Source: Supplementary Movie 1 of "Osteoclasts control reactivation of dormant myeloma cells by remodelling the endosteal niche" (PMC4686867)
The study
The authors inject fluorescent mouse myeloma cells into mice of the matching strain and use two-photon microscopy of the tibia to follow individual tumour cells in bone, testing how the bone environment affects them.

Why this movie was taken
It is part of the first description of tumour cells arriving in intact bone. An anaesthetised C57BL/KaLwRijHsd mouse received 5TGM1-eGFP myeloma cells through the tail vein while the tibia was imaged. Green: eGFP myeloma cells. Red: vasculature, labelled with injected Alexa Fluor 680-albumin. Blue: bone collagen (second-harmonic signal); red over blue looks magenta. Left panel: lateral view (XY). Right panel: axial view (XZ) of the same volume. Images were taken every 30 s; the clock (hh:mm:ss, with an extra pair of digits) counts from cell injection and runs from 00:52:00 to 00:59:30. Scale bar 20 µm. The white circle is an annotation added by the authors.

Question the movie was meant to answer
About an hour after injection, can individual myeloma cells be seen in the living tibia, and how do they behave there over several minutes?

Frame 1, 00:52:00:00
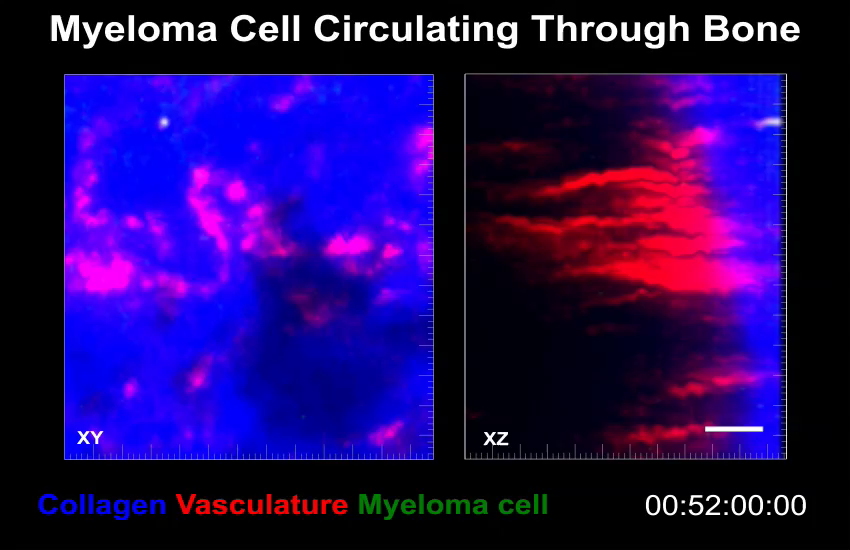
The system is living mouse tibia: a shell of mineralised, collagen-rich matrix, and beneath it marrow fed by blood vessels. Collagen gives the second-harmonic signal, and labelled albumin marks plasma. In the axial view, collagen occupies one side, presumably toward the outer bone surface, and albumin-filled vessels lie along its inner edge and reach into the collagen-free depth, probably marrow. Their long streaks are partly axial blur: the white speck, under 3 µm wide laterally, is drawn out to at least 8 µm in depth. Neither calibre nor true run into marrow can therefore be read from the streaks. In the lateral view, vessels form patches among the collagen, beside a collagen-poor area that may be a cavity or thinner bone.

Marrow sinusoids are known to be wide, thin-walled and slow-flowing, which lets blood cells cross into and out of marrow. Circulating myeloma cells could use the same route: pass through, lodge in a vessel, or leave it and settle near bone. The experiment tests whether single cells can be caught doing any of these.

At 52 minutes after injection the vessels hold tracer, so blood has reached this bone, although one frame cannot show flow. I see no convincing eGFP-positive cell. The speck near the outer bone side is only a few micrometres across and not selectively eGFP, so it is probably not a tumour cell.

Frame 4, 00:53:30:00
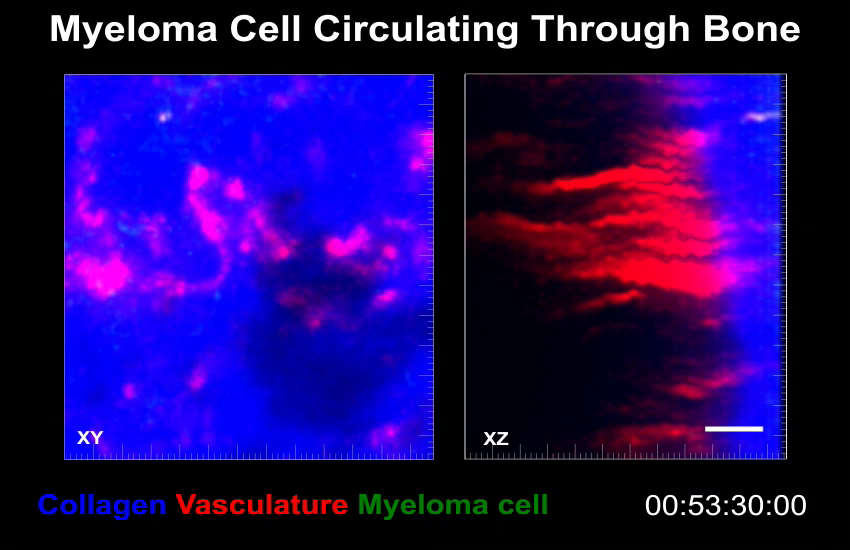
No myeloma cell has settled in this piece of bone over these 90 seconds: no cell-sized eGFP body appears in the vessels, marrow side or matrix. That rules out a readily detectable cell lodged here for the whole interval, but not one passing through. Even in slow sinusoids, blood would probably carry a free cell across this field of little more than 100 µm in seconds, so images 30 s apart would miss most of them.

The vessels keep their tracer and layout, including the curved channel in the collagen, and no spreading albumin haze suggests gross leakage. Their axial outlines waver back and forth without a trend, probably from breathing or pulse shifting the bone between optical sections, so I do not read this as vessels changing calibre. The bright speck stays at the same site near the outer bone face, which fits a fixed structure or debris better than a circulating cell.

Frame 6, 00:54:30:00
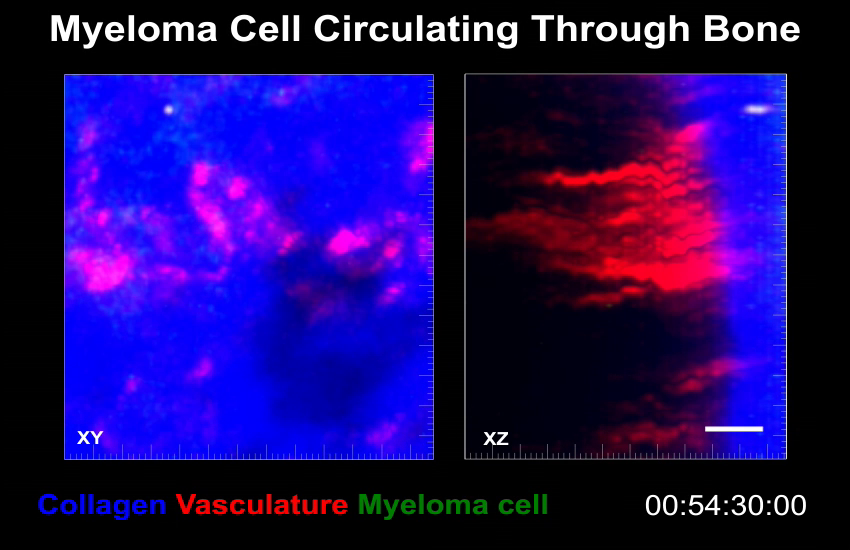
The bone still holds no detectable myeloma cell two and a half minutes into the recording. The faint, diffuse eGFP-channel speckle in the collagen, stronger now than at any earlier time, and a few isolated points near the vessels are far smaller than a myeloma cell, roughly 10 µm or more across, so they are probably autofluorescence or noise. Any tumour cells in the blood have either missed this region or crossed it between scans.

The vessels remain filled with albumin in the same arrangement, with no growing haze in the matrix to suggest gross leakage. The curved channel keeps a continuous lower arc, so it has not closed. The arc and most neighbouring vessels have shifted together by about 1 to 2 µm laterally, and the bright speck by about 4 µm in the same direction; speck and vessels also move roughly 3 µm inward in the axial view. Movement of the bone between and within scans explains this better than any change in the vessels. The speck's travel with the tissue strengthens the case that it is fixed to the bone.

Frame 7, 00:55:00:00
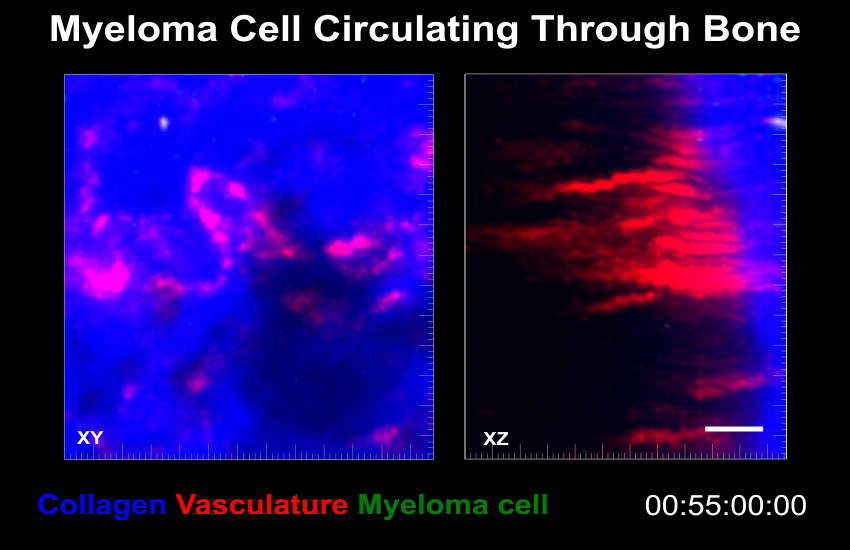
No myeloma cell has entered view at 55 minutes. The eGFP channel holds only pinpoint signals, far too small for a whole tumour cell, and the vessels keep their tracer without a spreading haze.

What changed is probably which slice of bone is sampled. The fixed speck moves at least 7 µm outward in the axial view, until it is cut off by the edge of the volume, and the inner edge of the collagen shifts about 5 µm the same way over much of its length, so the tibia has moved or tilted relative to the imaged volume. Remodelling could not thin collagen this way in 30 s. The collagen-poor area now looks broader and darker, with albumin-filled vessels along its upper rim and dimmer ones within it. This favours a marrow space or vascular canal under the bone shell over merely thinner bone. The curved channel keeps its lower arc and the neighbouring vessels slip back laterally, reversing the last displacement as expected of moving bone. The fading of the diffuse speckle in the collagen fits superficial autofluorescence leaving the volume, though noise could do the same.

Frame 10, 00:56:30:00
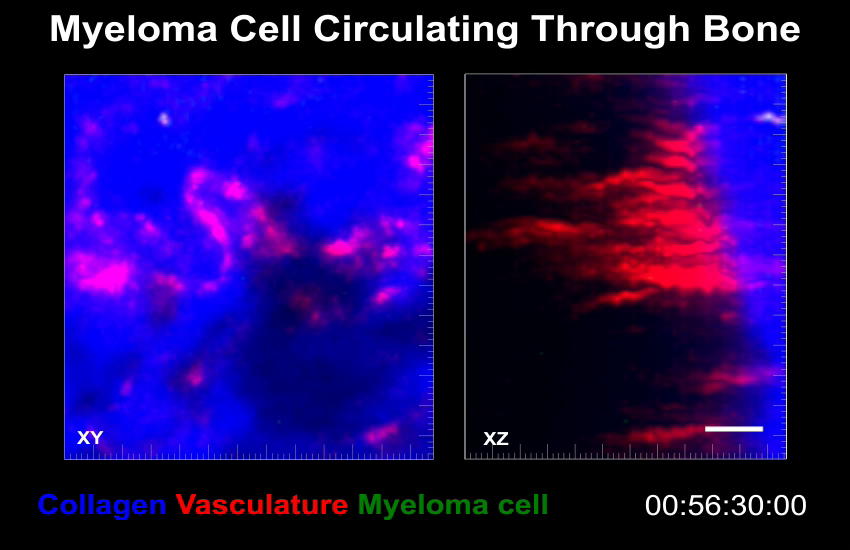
The bone remains free of detectable myeloma cells through 56:30. No cell-sized eGFP signal appears in the vessels or matrix, and the pinpoints that come and go are too small to be cells. With scans 30 s apart, this rules out settled cells here but not fast transits.

The tibia itself is moving back and forth: much of the inner collagen edge shifts inward, outward and inward again by about 2 to 3 µm in successive scans, and the fixed speck follows by 1 to 2 µm. This reversal supports motion, probably breathing or muscle tone, over tissue change. The faint collagen speckle returns at 55:30 but is nearly absent at 56:30 although the bone is again inward, so its origin stays open between superficial autofluorescence and noise.

One deep channel's albumin signal fades after 55:30 while a neighbour's brightens, and both changes persist through this small reversal. Axial motion alone explains this poorly. Blood may be redistributing, since packed red cells exclude albumin, but sideways drift, tilt or changing light scatter could look the same. No haze suggests leakage.

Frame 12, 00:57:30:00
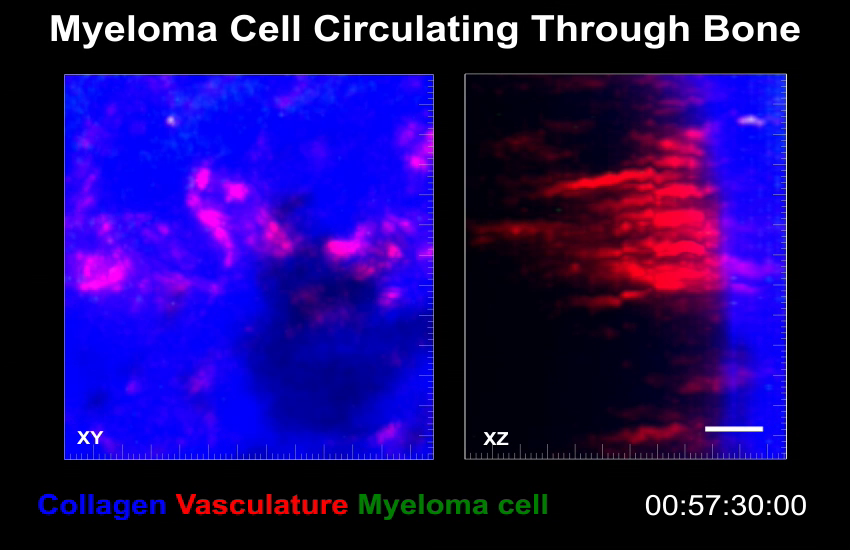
No myeloma cell has lodged in or left these vessels by 57:30. The eGFP channel still shows only pinpoints, in the collagen and the deep marrow side, all too small to be cells. Fast passages between scans remain possible.

The tibia makes its largest recent excursion. The fixed speck shifts a few micrometres outward at 57:00, then roughly 9 µm inward by 57:30. The diffuse collagen speckle strengthens in this inward position, further supporting superficial autofluorescence. Several albumin-filled vessels break or step sideways at the same depth, which separate vessels would not do together by constricting, so the bone probably jerked while that depth was being scanned. The same jerk may explain the straighter inner collagen edge and the curved channel's faint lower arc.

The deepest long channel dims while its neighbour brightens, but movement within a scan weakens my earlier suggestion of blood redistribution. Albumin remains confined to vessels, without a spreading haze.

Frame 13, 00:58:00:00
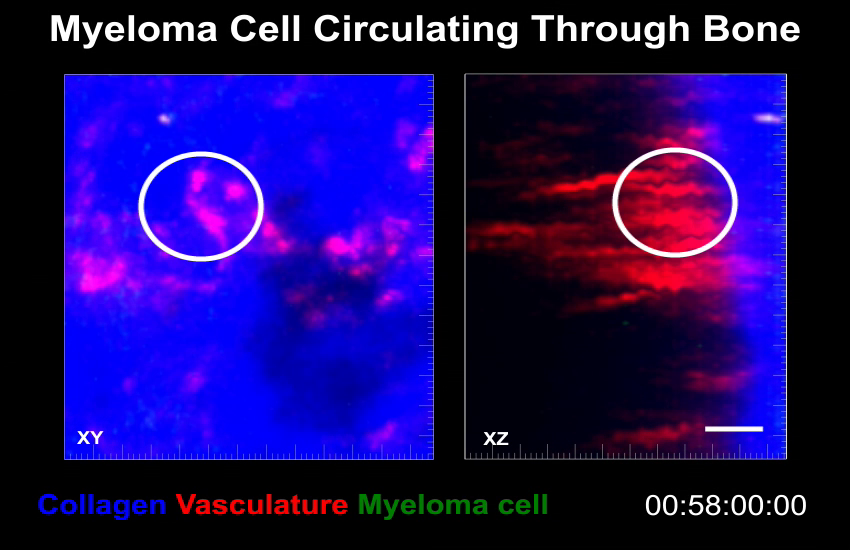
No myeloma cell is visible yet at 58:00, even inside the authors' circles, which mark the curved, albumin-filled channel in the lateral view and the vessels along the inner collagen edge in the axial view. The circled vessels contain tracer but no cell-sized eGFP signal, and no clear cell-shaped gap in the albumin. The authors presumably mark where a cell is about to appear, so a vascular arrival is plausible, but it is not shown here.

The tibia has swung back outward: the fixed speck moves about 6 µm and the inner collagen edge follows, reversing the inward jerk. Vessels at the inner collagen edge keep their arrangement, while their shared ripple fits movement during the scan. The deepest long channel brightens again, so its dimming was temporary; together with this motion, that further weakens my suggestion of blood redistribution. Albumin still shows no spreading haze, so the vessels give no sign of gross leakage.

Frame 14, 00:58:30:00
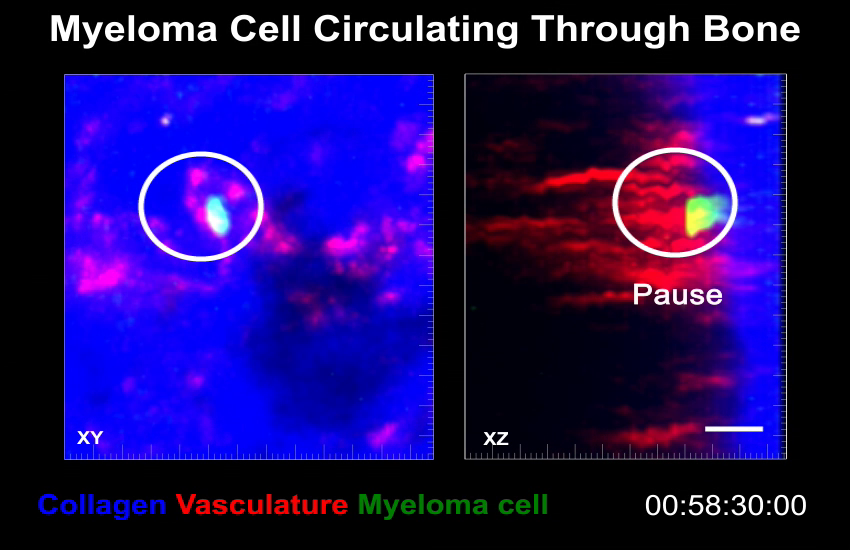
A myeloma cell has arrived at the curved vessel, and blood flow is the likeliest carrier. It was absent 30 s ago, and neighbouring vessels are almost unmoved in the lateral view, so drift of the bone did not bring it into frame. The eGFP-positive body, roughly 7 by 14 µm, lies along the channel's lower arm beside the inner collagen edge. Its lower part overlies bright albumin, while the rest extends over the dimmer space between the loop's two arms. Albumin under the cell is no weaker than before it arrived, so this view cannot separate a cell inside the lumen from one against the wall; the sudden arrival favours the lumen. The arm is only about 7 to 8 µm wide, narrower than the 14 to 28 µm reported for calvarial marrow sinusoids [PMC7156750], so elongation may mean that the vessel is squeezing the cell.

In the axial view, the cell's eGFP fades gradually toward the bone but ends abruptly on the marrow side, where the vessels continue without a step. The cell probably arrived or left partway through the stack. Yet it stayed in place across several optical sections, so it had slowed or briefly stopped rather than moving with free flow. The authors' "Pause" label accompanies a freeze of the playback at this clock time, so it is not separate evidence that the cell stopped. One frame cannot separate brief arrest from lasting adhesion, and nothing shows it leaving the vessel.

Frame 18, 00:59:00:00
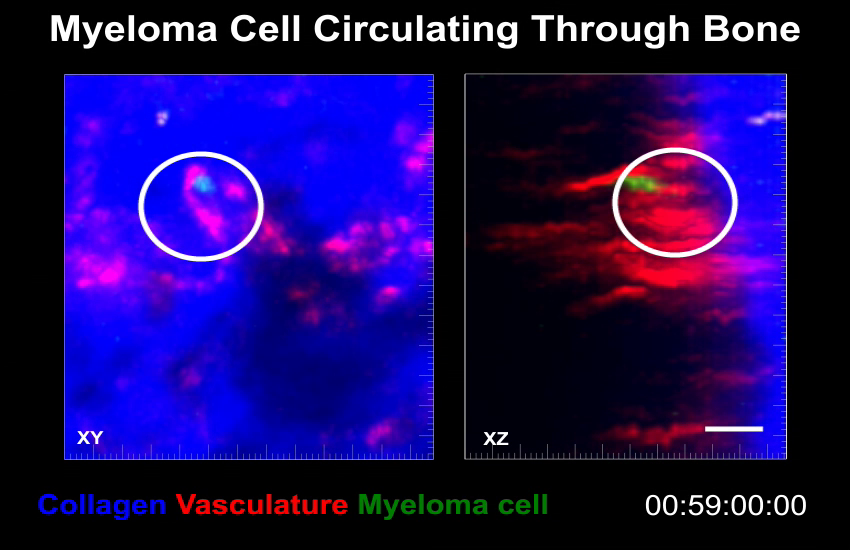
The myeloma cell did not lodge where it slowed: eGFP has left the curved vessel's lower arm. That arm's albumin is much as it was before and during the cell's stay, so the movie shows neither a blockage nor a reopening. A smaller, dimmer eGFP body now lies at the vessel's upper end, beside the long channel running deeper toward marrow. If it is the same cell, it has moved about 12 µm laterally and 20 µm deeper, the depth being less certain because the earlier image was cut off on the marrow side. The fixed speck shifts slightly outward instead, so bone motion cannot account for this.

That is roughly 0.8 µm/s of net displacement, far below the 0.1 to 0.3 mm/s reported for red cells in calvarial marrow sinusoids [PMC7156750] yet faster than most leukocyte crawling. The average includes any time spent held, so it probably reflects stop-and-go passage or weak, rolling contact with the wall. A second cell replacing the first remains possible with 30 s sampling. Scattering at depth, or departure partway through the scan, could explain the weaker signal better than cell damage.

The albumin signal under the deeper body is about a third weaker than 30 s ago and lower than at any earlier time, as expected if the cell displaces plasma inside the lumen, although it lies just inside the loop beside the brightest albumin and a small sideways shift could contribute. This modestly favours transit within the circulation over entry into marrow. The earlier slowing now looks like transient arrest rather than lasting adhesion.

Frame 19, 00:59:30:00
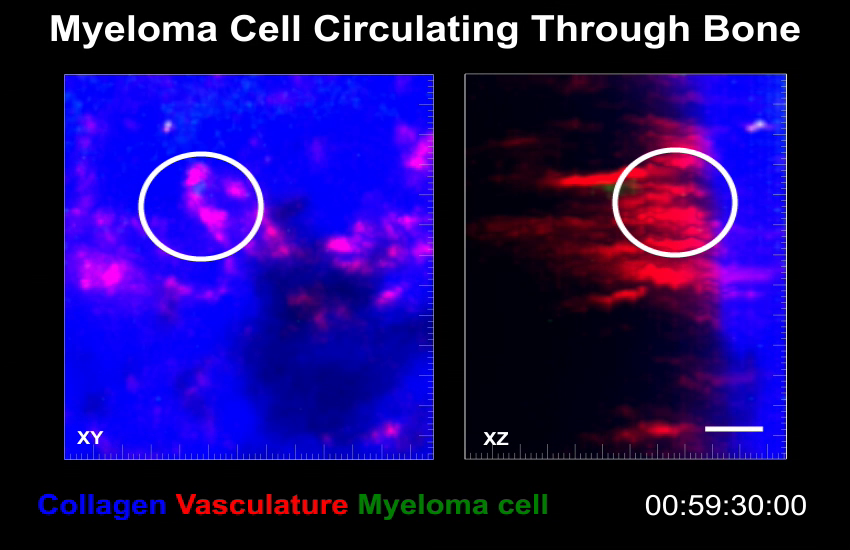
The myeloma cell has largely cleared from this vessel segment by 59:30, leaving only a faint eGFP trace at the curved vessel's upper end beside the long channel. The trace is about 8 µm deeper, but the fixed speck shows the bone itself shifting roughly 3 µm the same way, and its lateral position changes by only 1 to 2 µm. Net travel is therefore only a few micrometres, much less than in the previous interval, which fits uneven, stop-and-go movement.

Albumin signal returns where the deeper eGFP body lay, as expected if plasma refills the space the cell had occupied. The adjoining channel stays bright with albumin, so the small added depth alone is unlikely to explain the eGFP loss. The cell probably left while this site was being scanned or squeezed largely out of the sampled volume; its exit is not seen, and a stalled, partly hidden cell remains possible.

No eGFP spreads into marrow. Overall albumin signal is now about a third lower than at 52:00, also when scans with matching bone position are compared. The matrix beside the vessels has not brightened, so bleaching or tracer clearance is more likely than gross leakage. Across the movie, probably a single myeloma cell is detectable in living tibia in three successive scans a minute apart end to end, slowing in or against an albumin-filled vessel without demonstrated extravasation or lasting arrest.

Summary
Blood vessels beneath the tibia's collagen-rich shell can deliver circulating tumour cells toward marrow. Here, vessels held labelled albumin from 52:00 to 59:30, showing they had received blood. The signal fell by about a third without brightening of the surrounding matrix, so bleaching or tracer clearance is more likely than gross leakage. Back-and-forth bone motion probably caused much of the apparent change in vessel outline.

No cell-sized eGFP body was detectable through 58:00. At 58:30 a myeloma cell, roughly 7 by 14 µm, lay along and partly over a curved, albumin-filled vessel beside the inner collagen edge. Its signal spanned several optical sections, so it had slowed or briefly stopped. By 59:00 it had left that stretch, and a dimmer eGFP body lay deeper, about 12 µm sideways and 20 µm inward, where albumin was locally reduced. This was probably the same cell, although a second is possible. At 59:30 only a faint trace remained and the albumin had partly returned. Brief, stop-and-go passage within the circulation fits best; settling in bone was not seen. In the paper's companion movie of a colonising cell, by contrast, a myeloma cell stays in view for at least four minutes.

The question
The movie answers partly. It clearly shows that an individual myeloma cell can be detected in living tibia about an hour after injection: absent at 58:00, bright at 58:30. Its behaviour is less certain. The images at 58:30, 59:00 and 59:30 support brief slowing in or against an albumin-filled vessel, then displacement and near-complete loss of signal, rather than lasting arrest at the first site. The "Pause" label marks a freeze of the playback, not added recording time. Identity between frames, entry and exit were not captured, and a partly hidden, stalled cell remains possible. One cell in one field cannot show typical behaviour, and images 30 s apart would miss fast transits. No extravasation is demonstrated.

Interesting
First, the cell slowed in or against a curved vessel only 7 to 8 µm wide beside the endosteal (inner) bone edge. Its elongation and abrupt axial cut-off could mean a seconds-long hold by narrow calibre or wall adhesion. Slowing is fairly secure; the cause is not. Fast single-plane imaging with an endothelial label, with and without adhesion blockade, could separate them.

Second, the net displacement averages roughly 0.8 µm/s, against 0.1 to 0.3 mm/s reported for red cells in calvarial marrow sinusoids [PMC7156750], and is followed by little further travel. This could reflect intermittent wall contact or local stalls in flow. Confidence is low, because two cells could be involved and the first image was cut off in depth. Sparse dual-colour tumour cells plus red-cell or bead tracking would test identity and flow.

Third, albumin did not fall under the cell at 58:30, but dropped under the deeper body at 59:00 and partly recovered by 59:30. This could be a cell displacing plasma inside the lumen and then releasing it, which would argue for intravascular passage. Confidence is low to moderate, since small shifts of the vessel and axial blur can change the signal; blockage and reopening were not shown at the first site. An endothelial label would fix which side of the wall the cell is on, and line-scan flow measurements would test for obstruction.

